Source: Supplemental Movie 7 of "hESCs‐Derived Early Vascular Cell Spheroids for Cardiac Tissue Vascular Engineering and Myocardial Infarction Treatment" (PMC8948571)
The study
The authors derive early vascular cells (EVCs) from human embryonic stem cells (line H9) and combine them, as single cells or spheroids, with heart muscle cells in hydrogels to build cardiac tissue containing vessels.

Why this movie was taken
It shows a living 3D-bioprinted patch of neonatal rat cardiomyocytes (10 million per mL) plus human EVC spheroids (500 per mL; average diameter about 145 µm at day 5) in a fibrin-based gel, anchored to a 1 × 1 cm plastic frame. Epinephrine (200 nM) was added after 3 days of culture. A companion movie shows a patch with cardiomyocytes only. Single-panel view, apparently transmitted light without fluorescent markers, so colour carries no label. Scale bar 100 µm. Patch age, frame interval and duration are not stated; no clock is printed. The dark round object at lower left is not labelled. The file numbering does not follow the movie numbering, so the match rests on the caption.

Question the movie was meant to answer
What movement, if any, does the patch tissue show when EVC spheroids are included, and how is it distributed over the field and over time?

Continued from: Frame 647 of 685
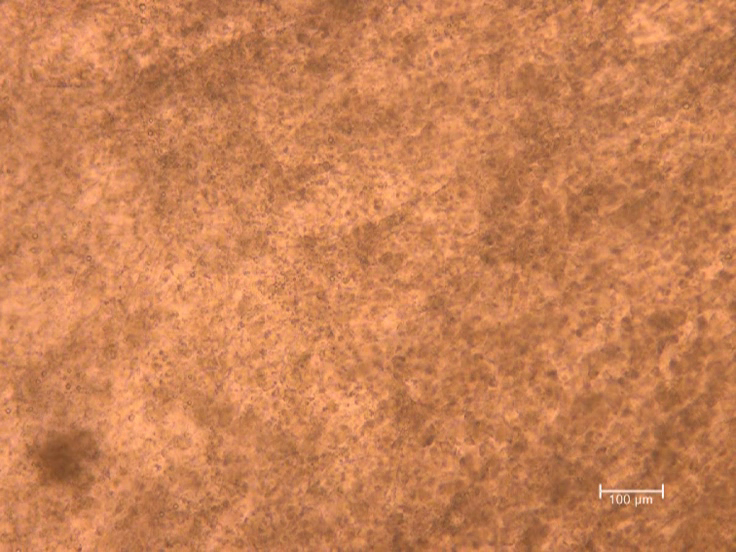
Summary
In this anchored patch, cardiomyocytes supply force and the fibrin-based gel transmits it. In cardiomyocytes generally, an action potential releases calcium and the sarcomeres shorten; as calcium is cleared, elastic matrix helps restore length. The patch beats nine times, with main pulls near frames 3, 55, 122, 189, 253, 327, 456, 529 and 598. Complete beats last about 25–35 frames and follow nearly the same loop. The whole field first shifts about 6 µm diagonally away from the dark body, then swings toward the body's side, with far cells 8–10 µm from rest, then moves about 5–6 µm crosswise and recoils. Between beats the tissue is still to within a few tenths of a micrometre. Gaps between pulls are 52–74 frames, except one of about 129 frames (327 to 456). The tissue then rests from about frame 619 to the last frame, 685.

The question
The movie answers it largely. A patch made with EVC spheroids beats repeatedly, at constant size, with true rest between beats. The whole field takes part, but unevenly: cells near the dark body, and the body itself, follow the same loop over about 60% of the distance of far cells. The swing reaches the body's surroundings one to two frames after the far side. The first shift barely changes cell spacing, as if tissue outside the view tows this region, whereas the swing shortens the region by about 0.6%. Force is therefore carried through continuous tissue, and some shortening lies within view. Electrical coupling is not shown here, although in the authors' calcium movie of a spheroid patch, flashes rise almost together over much of the field. The rate in beats per minute is unknown because the frame interval is not stated. The companion cardiomyocyte-only patch also moves in loops, with pulls about 30–80 frames apart and often paired, but one field of each with unknown timing cannot show what spheroids add. Without an untreated interval, neither can epinephrine's effect be judged.

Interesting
First, the loop itself. Opposite and crosswise movements in a fixed order suggest that parts of the patch contract and relax in sequence and pull this region in turn. In sheets of human stem-cell-derived cardiomyocytes, contraction started at multiple sites and did not simply follow the order of electrical excitation (PMC7511828). I am confident of the loop and moderately so of the cause; the hanging patch could instead swing. Calcium imaging with displacement mapping over the whole patch would separate these.

Second, the 129-frame gap is close to twice the usual interval, as if one beat was omitted. A pacemaker failure and a blocked impulse would look alike. Other ventricular cell cultures show irregular intervals with occasional long pauses (PMC9541716). My confidence in the pause is high, in its cause low. Longer voltage or calcium recordings, with and without epinephrine, would test it.

Third, far cells move more than the body at every beat. The body might stiffen its surroundings, or the frame anchors may lie nearer that side. I am confident of the unevenness but not of its cause. Mapping several identified spheroids, with a human-specific stain and local stiffness measurements, would help. The faint oblique streaks are only weakly aligned and lie about 40° from the axis of shortening, so they do not obviously set the direction of the pull.

